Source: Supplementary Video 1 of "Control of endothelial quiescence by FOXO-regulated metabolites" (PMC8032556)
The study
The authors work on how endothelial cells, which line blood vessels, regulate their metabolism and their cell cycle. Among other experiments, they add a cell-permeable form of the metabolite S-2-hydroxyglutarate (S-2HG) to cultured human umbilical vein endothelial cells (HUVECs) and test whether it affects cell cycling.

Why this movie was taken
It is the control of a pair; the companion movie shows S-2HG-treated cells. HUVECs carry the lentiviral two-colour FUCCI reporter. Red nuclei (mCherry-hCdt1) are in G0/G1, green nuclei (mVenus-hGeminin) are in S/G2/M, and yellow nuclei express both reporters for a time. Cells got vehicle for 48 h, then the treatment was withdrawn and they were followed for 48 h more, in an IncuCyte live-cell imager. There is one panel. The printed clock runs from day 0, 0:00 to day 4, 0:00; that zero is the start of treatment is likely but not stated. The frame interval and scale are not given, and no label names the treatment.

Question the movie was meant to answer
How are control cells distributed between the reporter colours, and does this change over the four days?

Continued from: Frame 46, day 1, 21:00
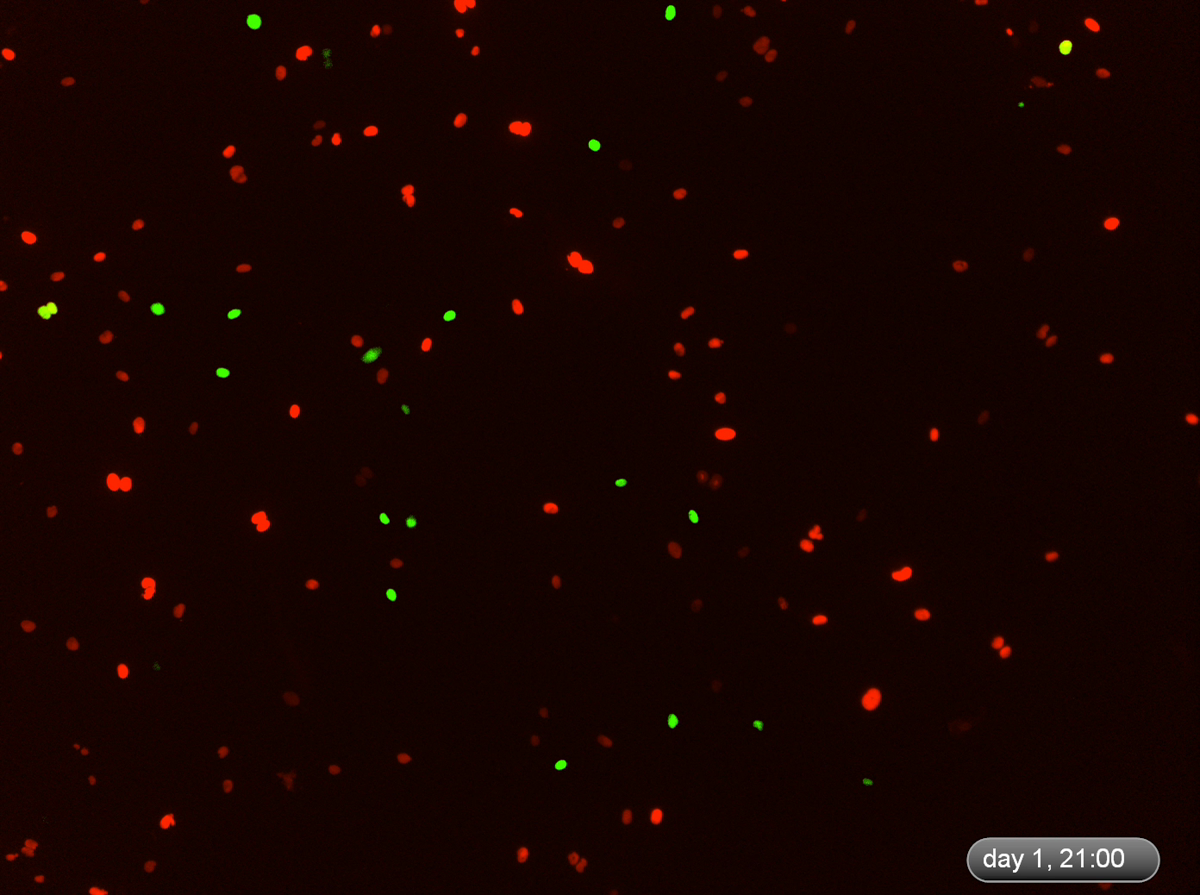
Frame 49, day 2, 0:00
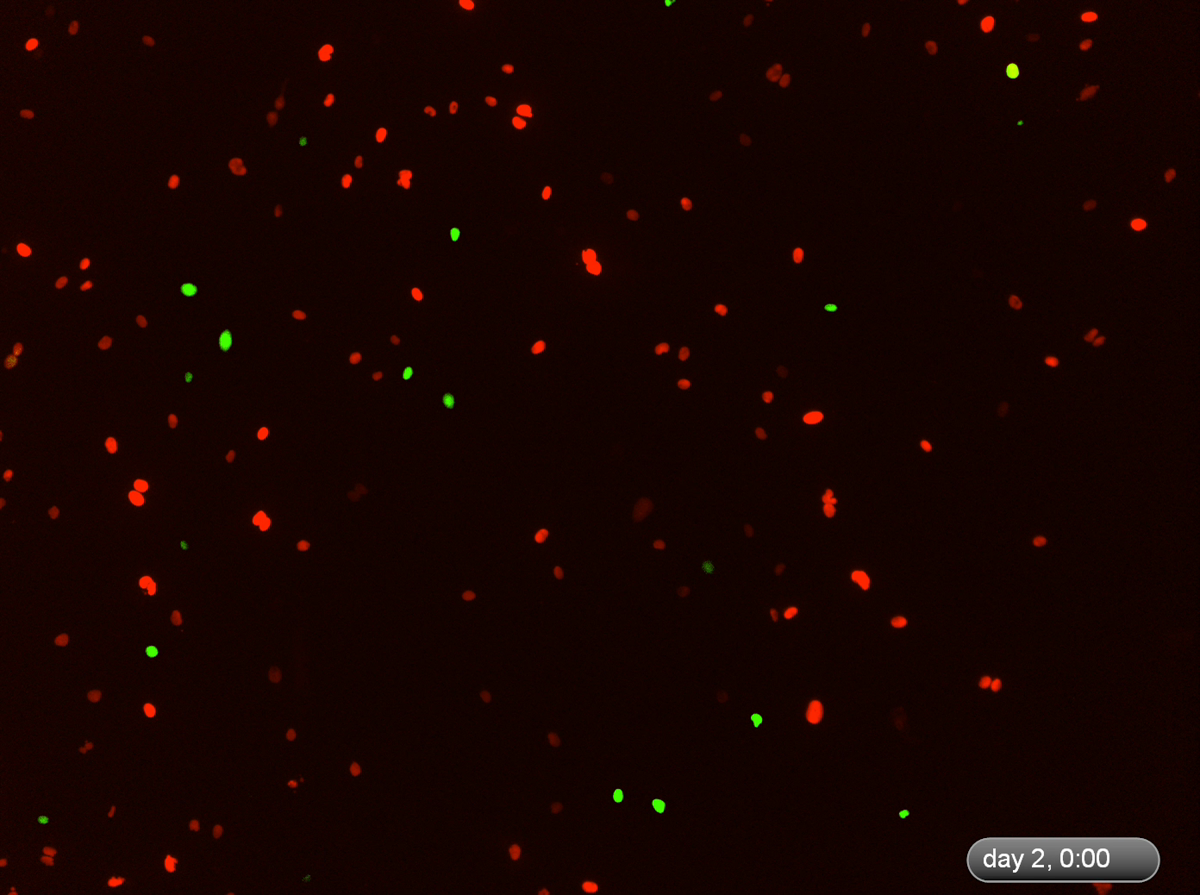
The control culture keeps its balance, with hGeminin-only nuclei still near 15%, as cells leave S/G2/M and others replace them. The left-centre trio loses its signal one cell at a time, and a bright central nucleus turns dim and diffuse within the last hour, probably at mitosis; I see no definite daughters. Recruits at lower left, lower right and right of centre go from faint to bright hGeminin within two to three hours, the last from nothing detectable, while hCdt1-only nuclei remain the majority.

The double-positive pair at the left edge behaves differently: both nuclei lose hGeminin over about two hours but keep hCdt1, and only two nuclei are visible afterwards. Slow hCdt1 clearance therefore no longer explains them well. They may have reactivated APC/C-Cdh1 and left the cycle undivided, or be a binucleate cell, though edge cropping could hide daughters.

If the clock started with treatment, vehicle withdrawal is due now; any response can only show later.

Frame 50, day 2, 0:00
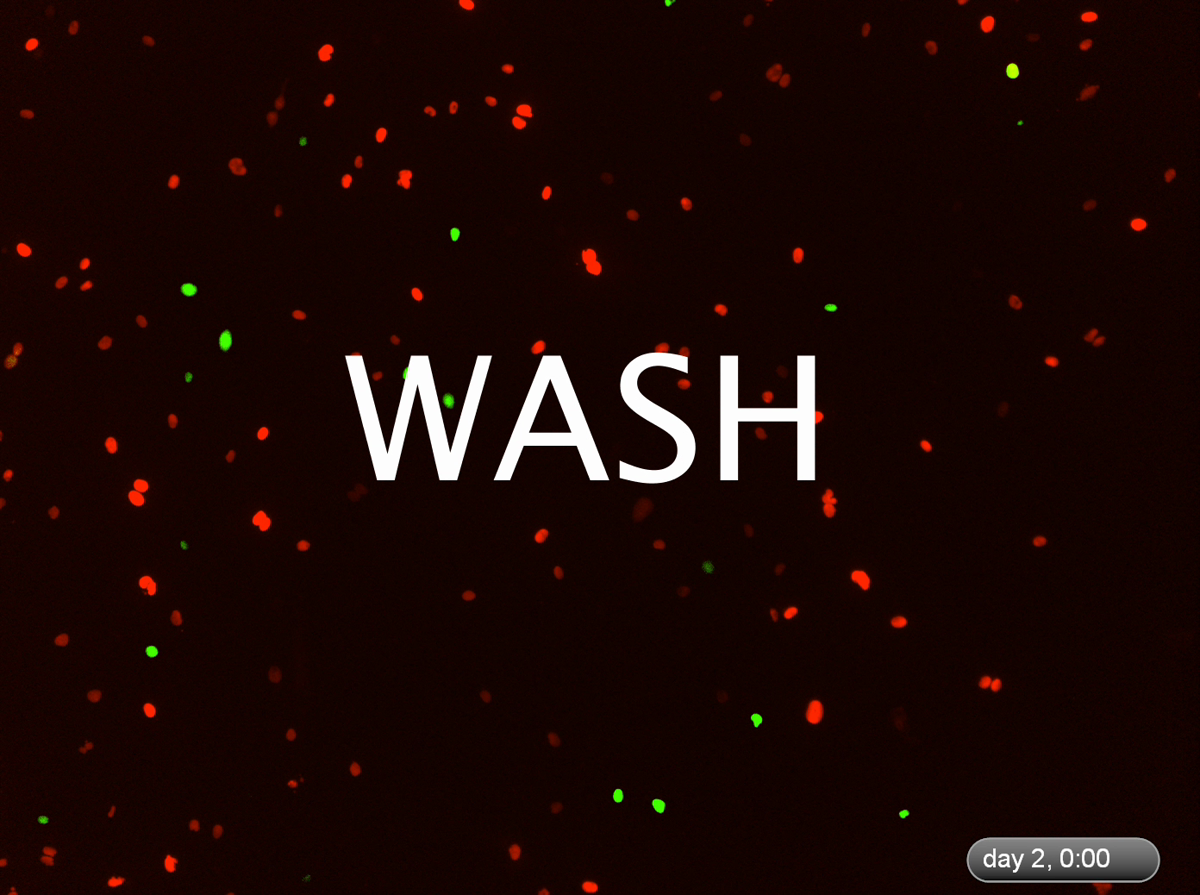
The cells have not changed: the clock stays at day 2, 0:00 and every nucleus outside the caption keeps its position and reporter signal, so this is the same moment, now marked as the wash. Placing the wash at 48 h supports my assumption that the clock began with treatment. The state just before withdrawal is therefore the one already described, with most visible nuclei carrying hCdt1 alone and about 15% hGeminin alone.

For these control cells the wash removes only vehicle, but it probably also brings fresh medium, with renewed growth factors and some mechanical disturbance. Growth factors act before the restriction point, so resting or G1 cells would need hours to show any response as hGeminin. If S-phase entry rises later, medium renewal would be one explanation, and the companion movie's recovery has to be judged against it.

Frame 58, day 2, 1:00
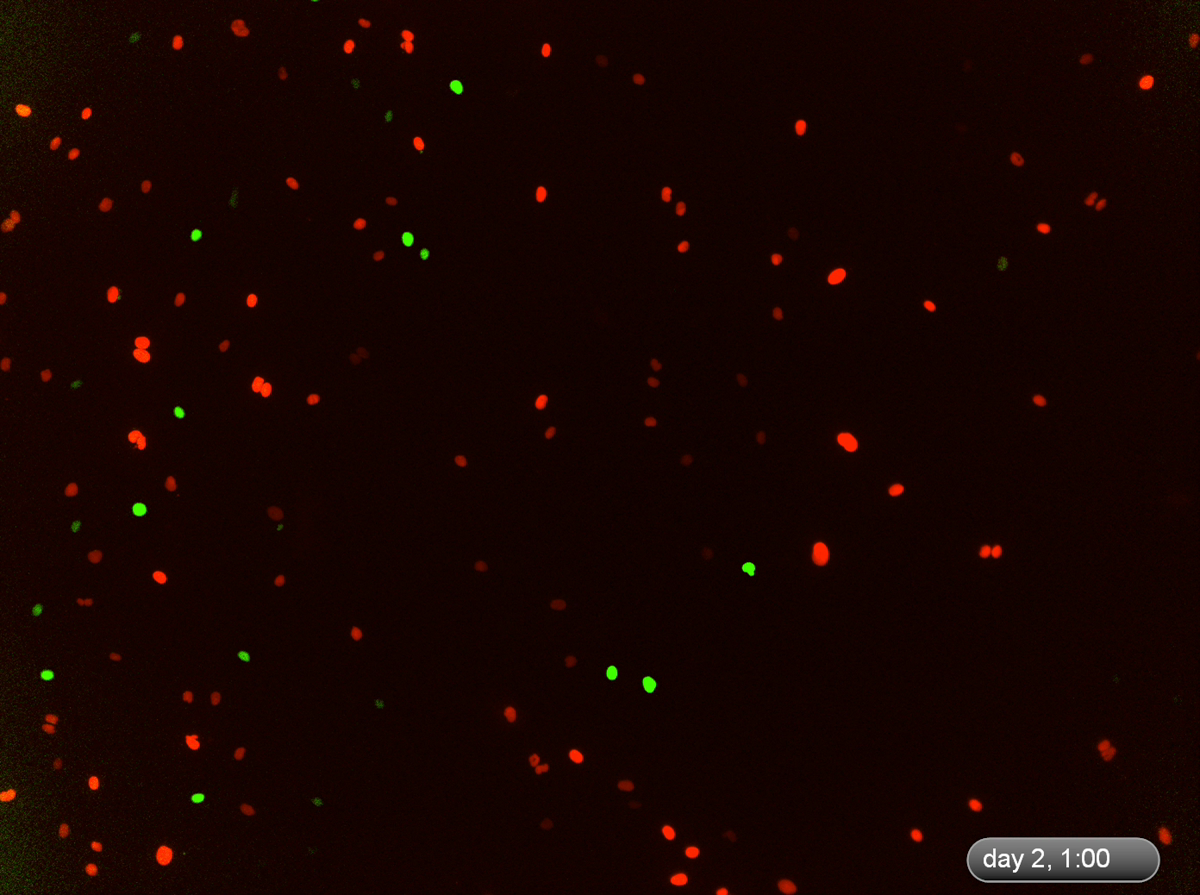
The wash probably strips off loosely attached or dying cells, while the attached ones keep cycling as before. Allowing for the field's displacement, several hCdt1 nuclei have disappeared, including a bright central doublet and a fragmented cluster right of centre. An hour is too short for so many to leave by cycling, so detachment is likelier, though I cannot see them lift off.

Turnover continues. At left-centre one bright hGeminin nucleus is now a dim smear and its neighbour is gone, consistent with APC/C at mitosis, while fainter nuclei below them have brightened. A large hCdt1-only nucleus near the centre, diffuse at the moment of the wash, is replaced by a close pair, another division without visible hGeminin.

Several faint hGeminin nuclei appear mainly on the left, but once the brighter background along that edge is allowed for, hGeminin-only cells make up only about 15-17%, hardly above the 14-15% before the wash. These cells must have been committed already, since renewed growth factors could not carry resting cells into S phase this fast.

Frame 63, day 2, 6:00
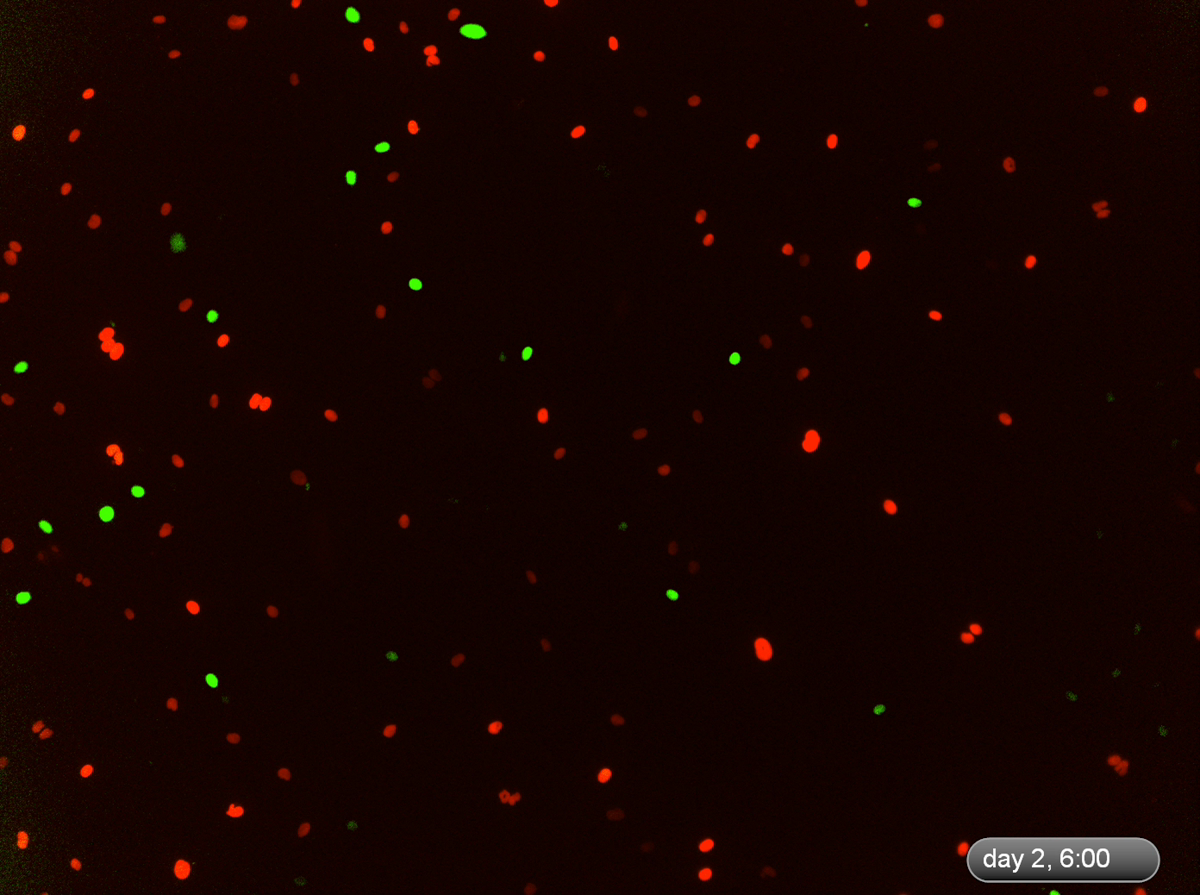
The control cells enter and leave the hGeminin-positive part of the cycle in near balance: hGeminin-only nuclei reach about 20% by 2:00 and then hold there, with 19% at 6:00, so the wash has produced no surge. At upper left, a faint pair becomes bright by 4:00. Two central nuclei go from undetectable to bright within about three hours, and by 6:00 several faint hGeminin nuclei appear at lower right, probably the start of another local group.

Exit continues alongside. Of the bottom-centre pair, one nucleus loses its signal by 3:00 while the other swells into a diffuse body and is gone by 4:00; an upper-left nucleus turns large and dim at 6:00. Both fit mitosis, though I see no clear daughters. An hCdt1-only cell at upper left does show them: it swells at 4:00 and is two small nuclei at 5:00, with hCdt1 specks between them, possibly lagging chromatin.

Most hCdt1 nuclei persist, which suggests that any stripping by the wash was brief. Recruitment began too early for resting cells to have responded; fresh medium may have hastened some late-G1 cells, but the level is within the range of the pre-wash waves.

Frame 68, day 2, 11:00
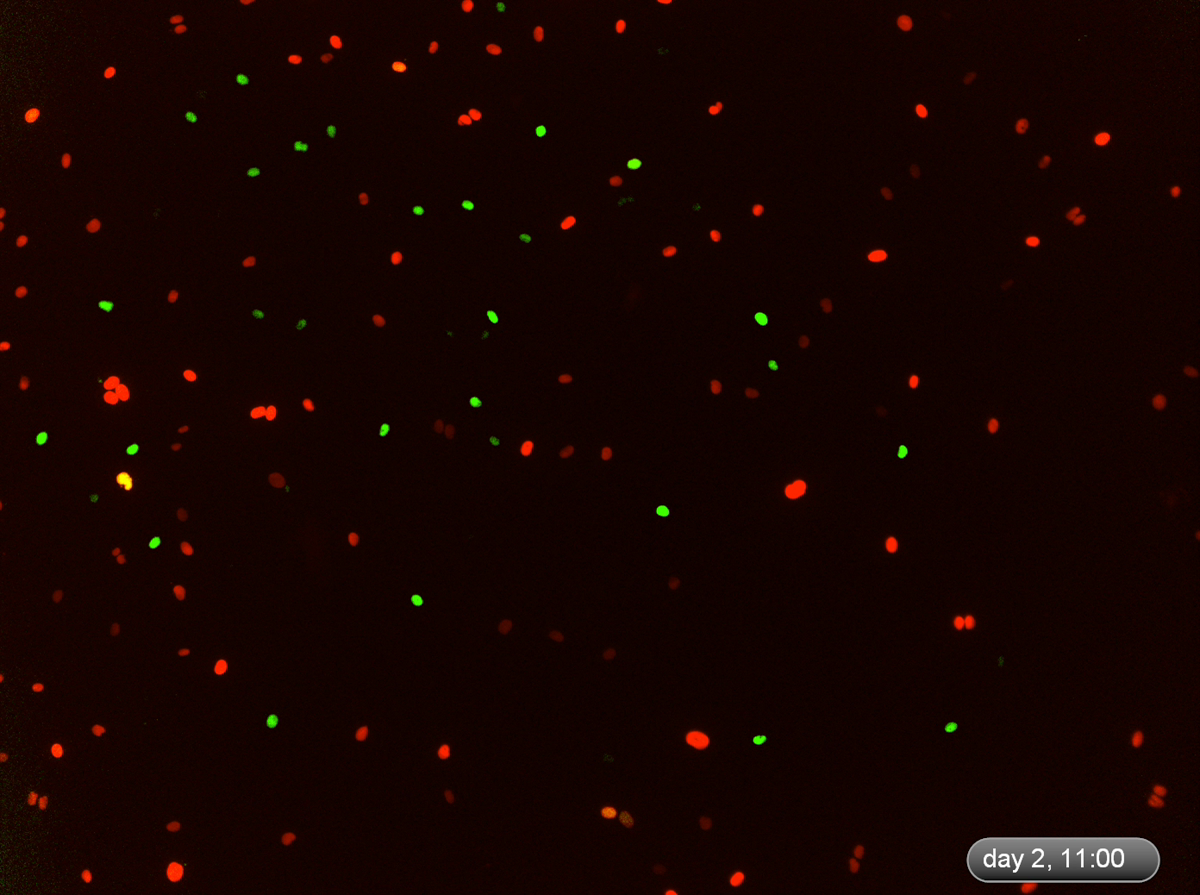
The culture is replacing one S/G2/M cohort with another, so hGeminin-only nuclei stay just under 20% until 9:00 and edge up to about 22% by 11:00 while the cells behind that figure change. Across the left half, many bright hGeminin nuclei swell and vanish within an hour or two. One round nucleus becomes a doublet at 7:00 and is dark by 8:00, fitting division followed by APC/C clearance of hGeminin. A new upper-left group, barely detectable at 9:00, appears faintly at 10:00 and is brighter by 11:00.

Other recruits come visibly from the hCdt1 pool. A touching left-centre doublet gains strong hGeminin from 7:00 to 9:00 yet keeps hCdt1; its two bodies change together, so it could be sister cells or a binucleate cell. A bottom-centre pair also begins carrying both reporters.

The faint lower-right nuclei mostly fade by 8:00, so I was wrong to expect a group there. Fresh medium might have promoted the later entries, but similar waves preceded the wash.

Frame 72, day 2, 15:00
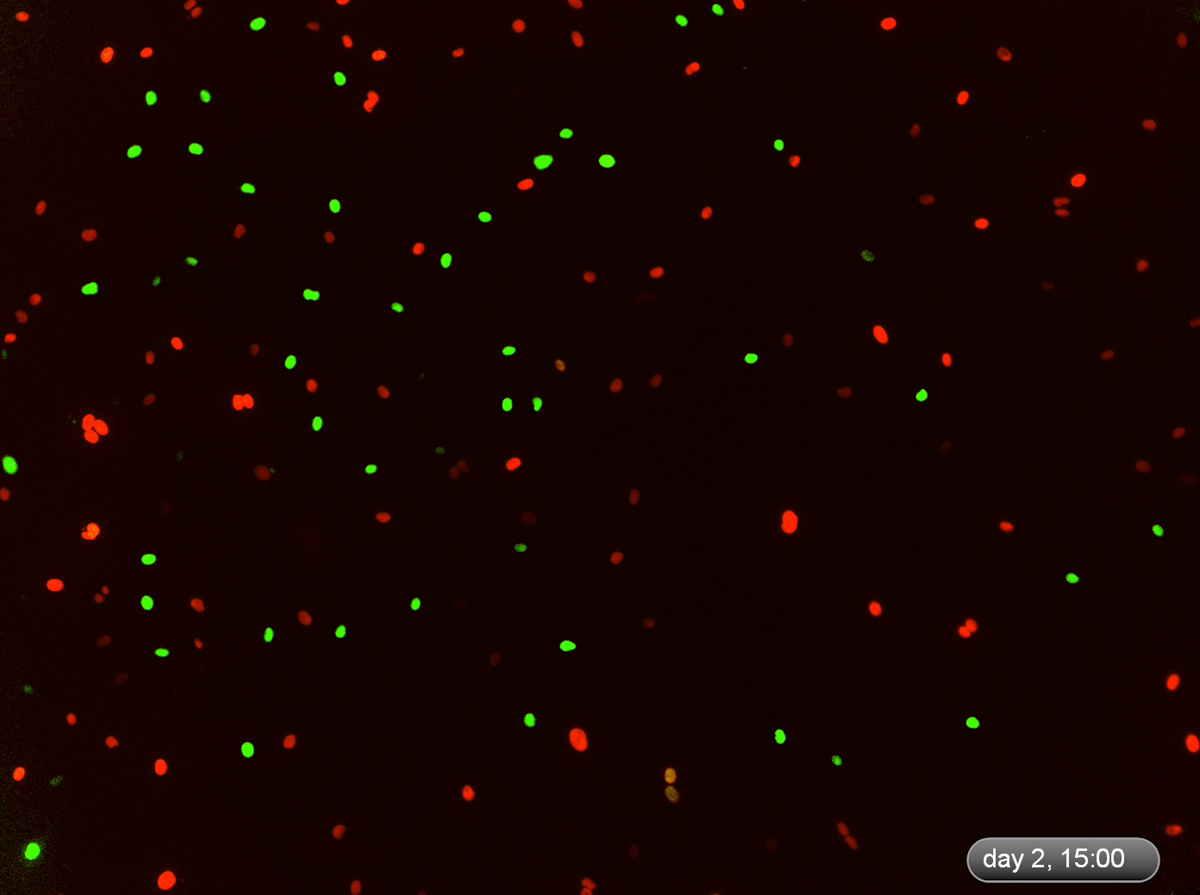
The culture's balance has tipped toward S/G2/M: hGeminin-only nuclei climb from about 22% to a third, above the day 0 peak of 26%, with most of the rise between 11:00 and 13:00. The upper-left and central groups brighten over two to three hours, including nuclei that were faint at 11:00. Cells still leave: one nucleus right of centre swells at 12:00 and vanishes by 13:00, and a central one does the same at 14:00 and 15:00, fitting mitosis.

The surge comes 11 to 13 hours after the wash. Quiescent epithelial cells released by wounding took 12-20 hours to show hGeminin (PMC3774768), so fresh medium is now a more plausible contributor, though unproven; drift and cell-to-cell timing also affect the count.

The left-centre double-positive body loses hGeminin steadily over four hours yet keeps hCdt1 and yields no separate daughters; its two lobes stay joined. This second such case favours APC/C reactivation without completed division, perhaps leaving a binucleate or dying cell. The bottom-centre pair still carries both reporters, now weighted more toward hGeminin.

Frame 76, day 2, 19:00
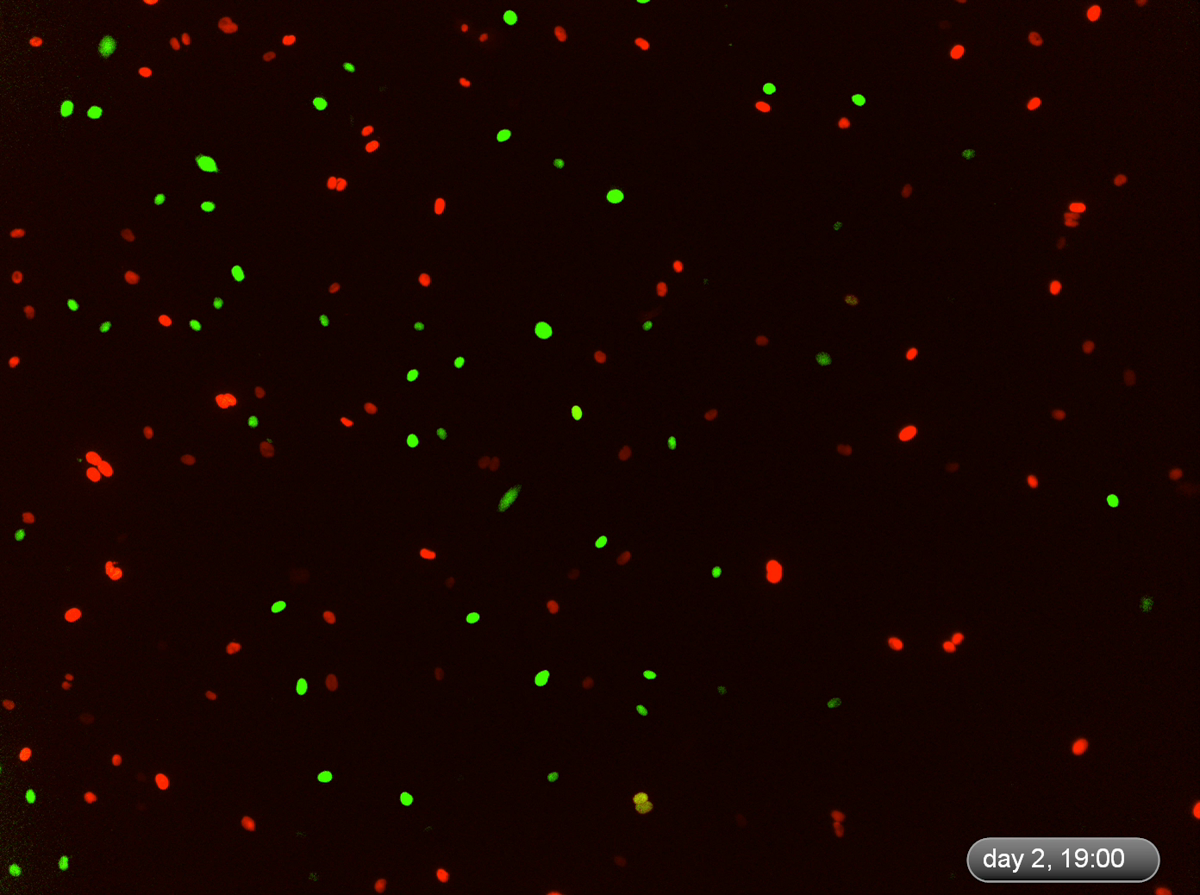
The control cells are sustaining a large S/G2/M population by recruitment and division together, with hGeminin-only nuclei edging up from roughly a third towards 40%. At left-centre, nuclei with no detectable hCdt1 emerge faintly from 16:00 and brighten over two to three hours, as if APC/C-Cdh1 has recently switched off. One central cell shows the rarer textbook handover: its mixed signal shifts to mostly hGeminin within four hours.

Exit is also brisk. One left-centre nucleus swells at 18:00 and vanishes by 19:00. In the last hour two compact hGeminin nuclei spread into a leaf-shaped and a spindle-shaped cell, and a third becomes large and dim, probably as their nuclear envelopes break down. Yet one large, round upper-central nucleus stays bright throughout, so size alone does not signal imminent mitosis.

The bottom-centre pair is still double-positive, its bodies now touching. This high post-wash fraction is compatible with a fresh-medium response, but a spontaneous wave remains possible.

